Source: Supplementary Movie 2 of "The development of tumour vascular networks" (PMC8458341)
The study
The authors film human endothelial cells (ECFCs), breast cancer cells (MDA-MB-231) and pancreatic cancer cells (BxPC-3) in an in vitro vascular assay, and use image processing and graph theory to measure and compare how each cell type arranges itself over time. The cancer cells serve as models of vasculogenic mimicry, in which tumour cells rather than endothelial cells line vessels.

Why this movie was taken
It is the breast cancer example. MDA-MB-231 cells (1.5 × 10^4 per well) were seeded on 10 µl Matrigel in a well of an Ibidi angiogenesis µ-slide and filmed at 10× for up to 48 h. No drug treatment or fluorescent marker is described for this assay; the image is greyscale. There is a single panel, showing one well. The printed clock runs from 0 to about 47 h in the usable frames, roughly 30 min per frame (estimated from the clock and frame count). Scale bar 600 µm.

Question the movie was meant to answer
How does the arrangement of the breast cancer cells on Matrigel change, if at all, over two days?

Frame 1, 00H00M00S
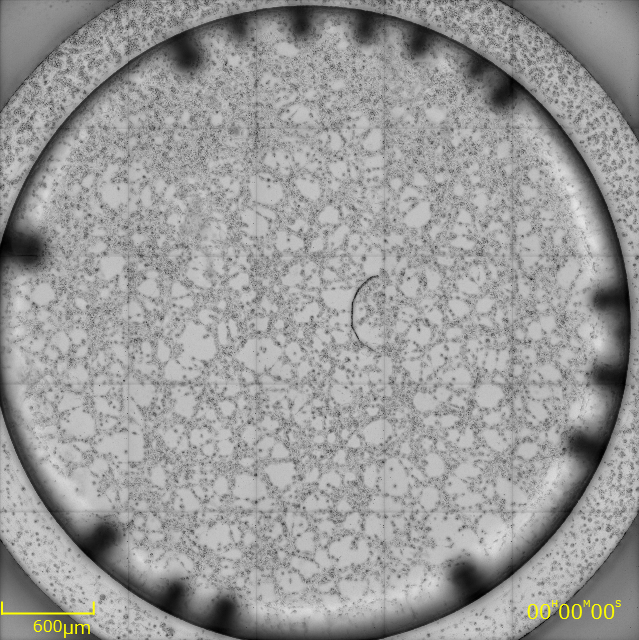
MDA-MB-231 cells are triple-negative breast cancer cells with a mesenchymal character: they make little E-cadherin, move readily and, in other work, grip matrix through integrins and cut it with metalloproteinases. Here they sit on Matrigel, a soft gel rich in laminin and collagen IV that resembles basement membrane. On such gels, endothelial cells pull on the matrix and on each other, line up into cords and enclose cell-free spaces. The experiment asks whether these tumour cells arrange themselves similarly, as in vasculogenic mimicry, and whether the pattern lasts. With no marker, the movie can show arrangement, but not lumens or vessel identity.

At clock zero the cells already form a fine, crowded mesh across the roughly 4 mm well. Bands several cells wide, with some thinner strands, surround many rounded or polygonal gaps, mostly about 50–150 µm across, with a few near 250 µm. Most cells still look like small, separate dots rather than long, fused cords. Uneven settling could leave some gaps, but their number and the strands bordering them suggest that early attachment and traction had probably begun before filming. Cells on the surrounding ledge, probably outside the gel, are scattered or in small clumps without comparable gaps, which fits a role for the matrix.

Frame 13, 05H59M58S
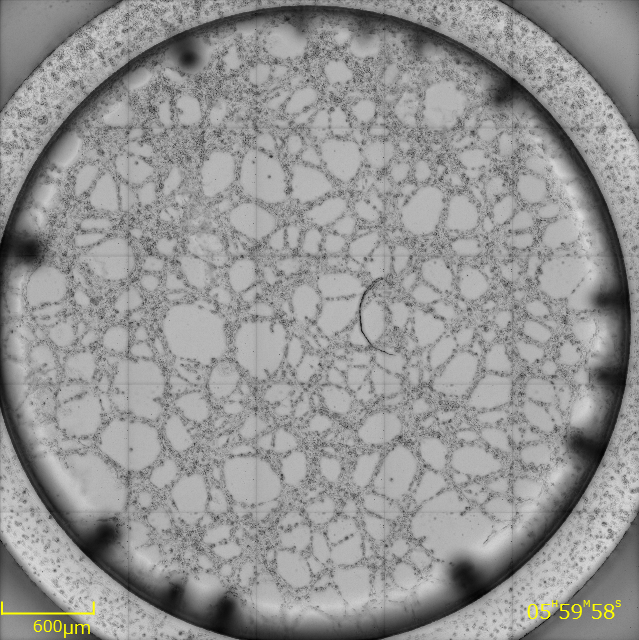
The MDA-MB-231 cells are gathering into a coarser, clearer network, moving out of the spaces and into the bands between them. Gaps widen steadily over the six hours: one near the upper-right rim roughly doubles to about 250 µm, and the largest, left of centre, reaches almost 400 µm. Many small openings are lost as neighbours enlarge or merge, leaving smooth, rounded spaces almost free of cells, bordered by strands often one or a few cells wide. The cells in these strands still look beaded, and crowded patches persist, especially toward the top.

Contractile cells probably pull on the soft gel and on one another, so cell-rich bands compact while sparse regions open; crawling along aligned matrix could add to this. A curved fibre near the centre shifts by about 50 µm, consistent with traction moving the surface beneath it, although it could simply be dragged. Cells on the ledge still form no comparable network, again pointing to the matrix.

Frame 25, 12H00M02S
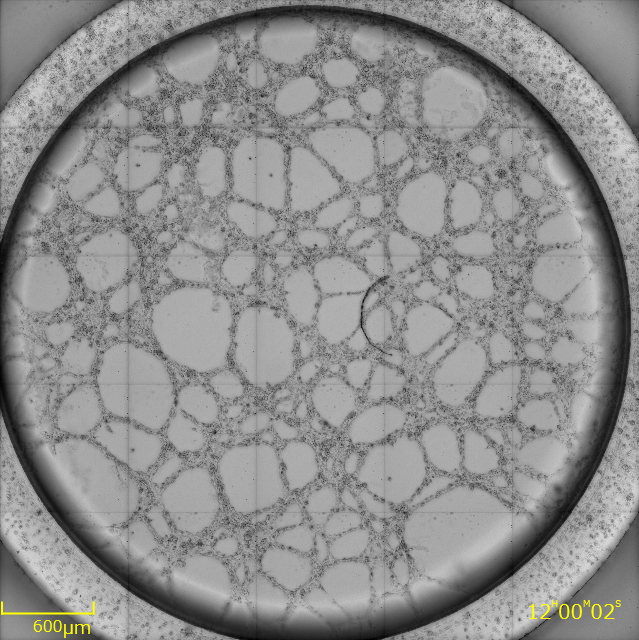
The MDA-MB-231 network is coarsening: fewer, larger cell-free spaces replace the many small ones, and the bordering cells draw into denser, smoother cords. This proceeds gradually through the six hours. The large space left of centre widens from about 400 to 530 µm, and the one near the upper-right rim reaches about 400 µm. Toward the lower right, loose strands ending inside a big space shorten and join its edge, which becomes a continuous arch. Elsewhere, narrow openings close between neighbouring strands, or spaces merge as thin partitions disappear.

Contractile tension probably drives this: weak links detach or are pulled in, while well-connected strands gain cells and thicken. The rounded spaces and taut strands between junctions fit that idea, but migration along strands could contribute. The central fibre now barely moves, so the case for large-scale gel displacement is weaker here. The crowded upper region remodels less completely, perhaps because more cells must be rearranged.

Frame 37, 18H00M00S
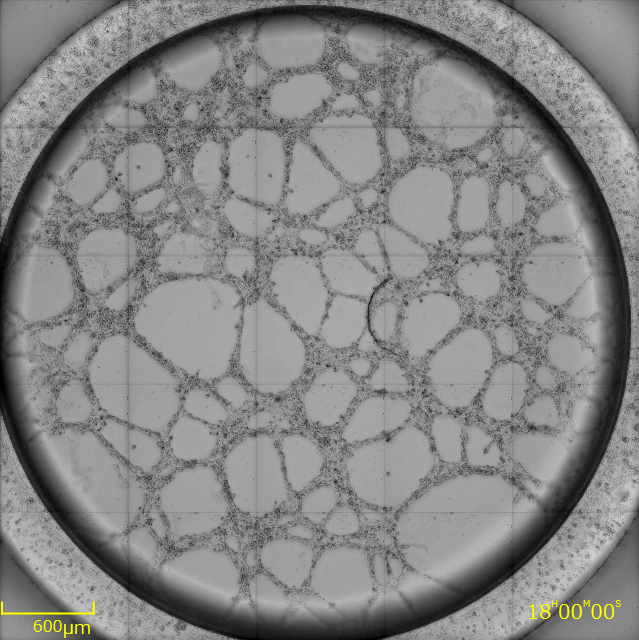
The MDA-MB-231 network keeps coarsening, now partly by strands zipping together. Below and to the right of the central fibre, two parallel strands close the slit between them and become one cord by about 15 h. Toward the lower right, strands over the big space converge more slowly, joining its edge as a single thick arch only near 18 h. Adhesion between touching cells, with tension along the strands, probably drives this; continued crawling along them could help.

Large spaces grow at the expense of small ones: the one left of centre widens from about 530 to 700 µm, while several openings in the crowded upper region shrink beside an enlarging neighbour. Some broad bands thin to narrow partitions as cells gather elsewhere, probably at junctions, yet many thin partitions hold, so the network remains connected. The fibre shifts about 40 µm with the adjoining cells, consistent with local pulling but not proof of gel movement.

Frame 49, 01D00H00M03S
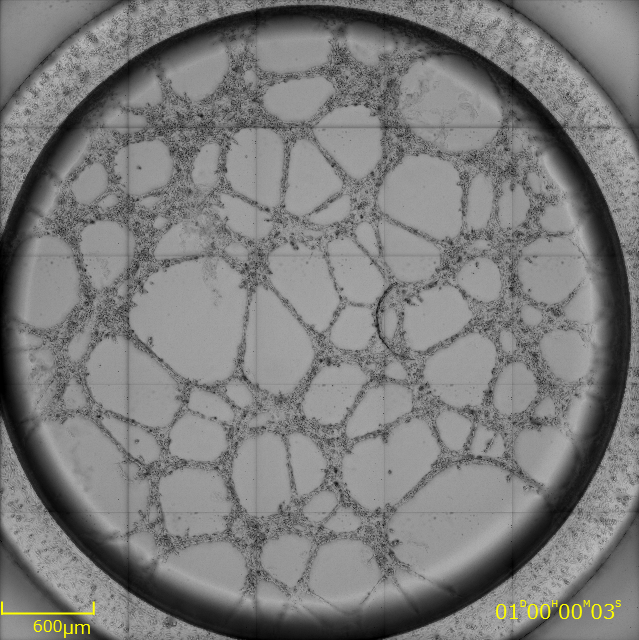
The MDA-MB-231 network is still coarsening at 24 h, with its main cords intact while small openings are lost. Several openings in the crowded upper region and between the central spaces shrink gradually and close as their bordering cells meet. The space left of centre grows to about 820 µm tall as the broad band along its upper edge thins to a narrow cord, and the one near the upper-right rim reaches about 680 µm.

Connections also fail: right of the central fibre, a thin arching strand comes loose at its far end just before 20 h and folds back onto the band above, closing the pocket between them by 24 h. Toward the bottom, parallel strands gather into one dense junction. Uneven tension probably explains both outcomes, freeing weakly held strands and pulling neighbours together. The fibre moves another 60 µm with adjoining cells, again consistent with local traction.

Cord edges now look spikier, partly because cells are extending protrusions: two dark cells on the border right of the fibre lengthen into the open space, and on the right-hand rim space a cell pushes out of a border that hardly moves at about 23 h, standing clear of it by 24 h. Elsewhere, cells left behind by retreating borders remain possible.

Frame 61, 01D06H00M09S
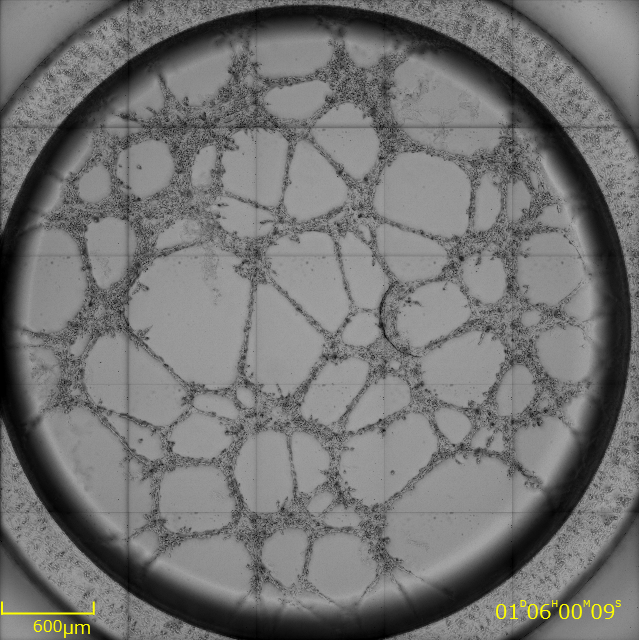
The MDA-MB-231 network keeps coarsening, but most main cords and junctions survive, so this is now mainly slow adjustment plus the loss of leftover small openings. Left of the upper centre, a slanting strand swings onto the band below it and closes their narrow gap by about 28 h. The slit beside the central fibre fills more gradually, nearly disappearing by 30 h, while the polygonal space to its left shrinks from about 280 to 220 µm. The fibre moves about 20 µm more and stops near 27–28 h. The space left of centre reaches about 900 µm tall. Uneven tension and adhesion between touching cells probably still explain this.

Cord edges are distinctly spikier, especially along the crowded upper-left band, where finger-like groups project into open spaces. Some are outward protrusions: below and right of the fibre, a border that was smooth at 24 h puts out a row of cells about 100 µm long by 30 h, while the cord it grows from barely shifts. Others may be cells still anchored as the border retreats; matrix loosened by proteolysis might contribute, but the movie cannot test that. Thin, straight partitions still span the larger spaces, so connections remain strong enough to resist general collapse.

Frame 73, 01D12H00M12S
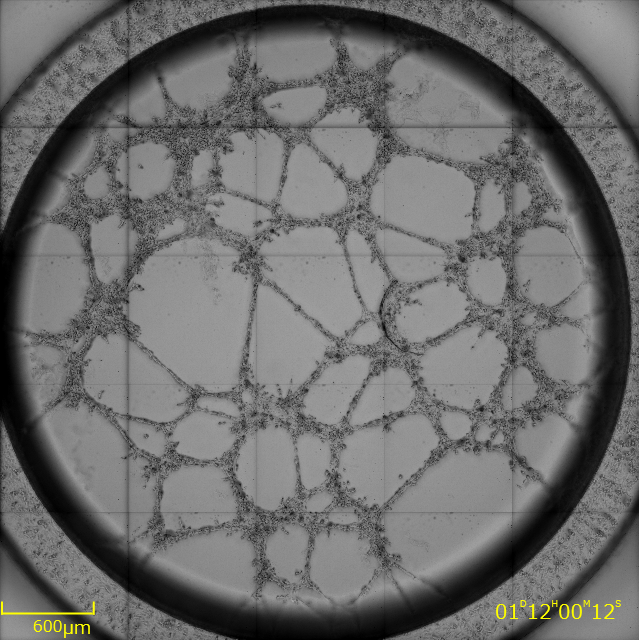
The MDA-MB-231 network changes slowly between 30 and 36 h: most main cords and junctions stay in place while small openings shrink beside the dense nodes. The little opening below the large left-of-centre space shrinks to roughly half its length but stays open, and the polygonal space left of the fibre narrows from about 220 to 190 µm and flattens. Above the large space, the neighbouring pocket shrinks as the border between them rises, bringing the space to about 970 µm tall. The lower border of the upper-right rim space also retreats into the network.

Residual tension and adhesion between cells probably favour closing short-edged gaps, while the long, thin partitions across the centre hold, perhaps because pull is nearly balanced at their ends. The fibre hardly moves, so there is little sign of large-scale gel displacement there.

Spiky groups of cells are now common on cord and node edges. The row below and right of the fibre shows how some arise: its tip advances from about 100 to 160 µm from the cord, the leading cell pulling ahead on a thin tether. That is outward crawling at roughly 10 µm per hour; trailing cells left by retreating borders could still account for other spikes.

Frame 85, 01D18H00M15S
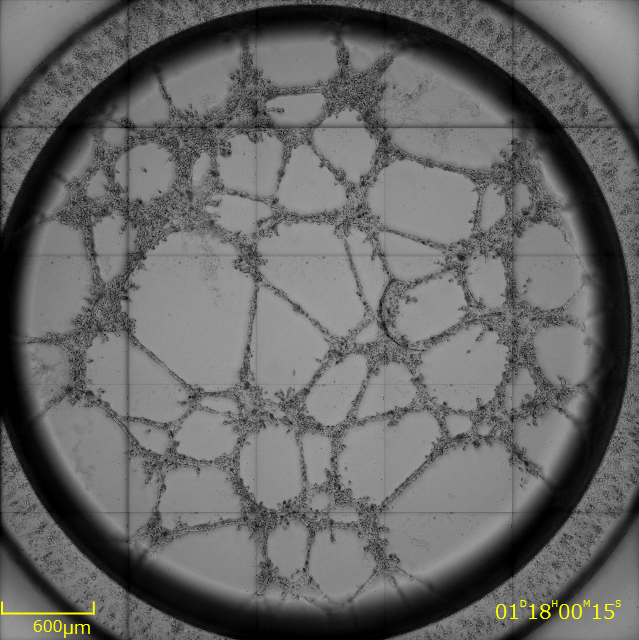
The MDA-MB-231 network has nearly stopped rearranging: its cords and junctions hold from 36 to 42 h, while activity shifts to their edges. Coarsening continues only slowly. The small pocket in the dense band above the large left-of-centre space fills in, as does the last of the little opening below it, that space reaches about 1 mm tall, and narrow openings near the right rim shrink. Thin central partitions stay straight, so tension and adhesion are probably still near balance.

Spiky cell groups now cover most borders, and the cords look looser and more frayed. In the right-hand rim space, the cells that have stood clear of the edge since about 24 h spread from a compact cluster into a loose line pointing back toward the cord, and below and right of the fibre the leading cell of the row reaches about 200 µm from its cord. Because the neighbouring borders barely move, outward crawling explains these cases better than trailing cells do. It fits the weak cell–cell adhesion and invasiveness of this line, which forms tighter aggregates and invades less when given E-cadherin (PMC2656544). Matrix digestion could help, and some isolated cells might be shed or dying; without markers, these remain open.

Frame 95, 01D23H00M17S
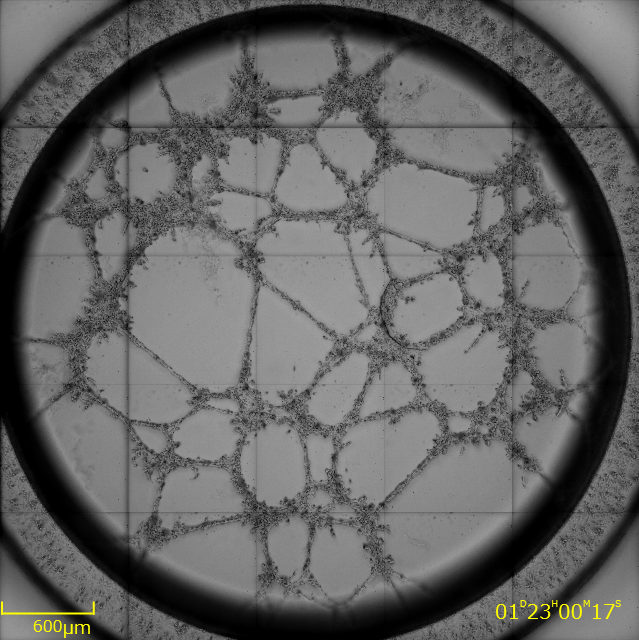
The MDA-MB-231 network keeps its plan to the end: the main cords and junctions of 42 h are still there at 47 h, and the large left-of-centre space stays close to 1 mm tall. Only the smallest openings keep changing, as one between dense nodes toward the lower right fills in and another near the bottom flattens. Residual tension and adhesion probably close these short gaps, while longer spans remain balanced.

Cells at the edges stay active, but advance little. Below and right of the fibre, the row's tip holds near 210–220 µm from its cord while the following cells close up the space behind the leader, making a nearly continuous chain. The line of cells inside the right-hand rim space draws together and almost rejoins the cord below. Both look like crawling in short chains, with cells that keep or regain contact, rather than shedding, though cell death and matrix digestion remain untested.

Over two days, then, a fine mesh coarsens into a lasting, increasingly frayed network. That resembles the pattern expected in vasculogenic mimicry, but does not show working vessels.

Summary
MDA-MB-231 cells on Matrigel grip the gel and one another, and probably turn contractile pull and crawling into a shared pattern. At clock zero they already form a fine, crowded mesh. Over the first 12 h they clear out of the gaps and compact into cords, so the large space left of centre widens to about 530 µm. Between 12 and 24 h neighbouring strands zip together, a weakly held strand comes loose and folds back, and small openings close, while that space grows to about 820 µm. Tension and cell–cell adhesion probably drive these mergers and failures.

After 24 h remodelling slows. Main cords and junctions mostly survive, and dense nodes fill the remaining small openings. By about 36–42 h the large space reaches nearly 1 mm and then stays close to that size. Meanwhile spiky cell groups appear on cord edges by about 24 h and cover most borders by 42 h, so a lasting network becomes frayed. Outward crawling is seen directly in a few places and is the likeliest general cause.

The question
The movie answers clearly for this well: the cells' arrangement changes strongly, then nearly settles. The 0 and 12 h frames show a fine mesh becoming rounded spaces bordered by cords. The 24 h frame shows fewer, larger spaces; the 36 and 47 h frames share most cords and junctions, with only small openings closing and edges fraying. The network therefore coarsens without collapsing within two days. In the companion movies, the endothelial network loses many strands by 36 h, while pancreatic cells keep broad bands with smooth borders in the centre of the well, so lasting cords with frayed edges are characteristic of the breast cancer well among these three.

It only partly explains why. Cells on the ledge, probably off the gel, never form this pattern, which suggests that matrix matters, but force and adhesion were not tested here. In other work, several cell types open similar holes in Matrigel by pulling on it, and blocking myosin II in A431 carcinoma cells slows the process (PMC6834294). A network on Matrigel is therefore not by itself a sign of vessel-like identity. One unlabelled well shows neither variation between wells nor lumens, so it supports a mimicry-like pattern, not functioning vessels.

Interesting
1. Cord edges become spiky while the cords hold their positions (24–47 h). One row of cells grows to about 200 µm from a nearly fixed cord, at roughly 10 µm per hour, before slowing after 42 h. The cells may shift from collective compaction to individual or small-chain invasion. Fairly sure for the rows that can be followed, moderately for the rest; dying or trailing cells could contribute. Label nuclei and membranes, add a death dye, track cells, and inhibit metalloproteinases.

2. Long, thin partitions persist while small openings close, somewhat as in a coarsening foam. Balanced pull between nodes, and strands anchored near the well wall, may prevent collapse. Fairly sure of the pattern, less of the mechanics. Cut single strands with a laser and measure recoil, with and without a myosin inhibitor.

3. The curved fibre shifts about 160 µm by 24 h and about 180 µm by 28 h, then barely moves, and by 47 h a band of cells lines it as the border of a round space. It may report declining net traction and act as a scaffold that holds a border in place. Low certainty: balanced forces would also stop it, and there is only one fibre. Embed beads to map gel displacement, and place fibres deliberately.

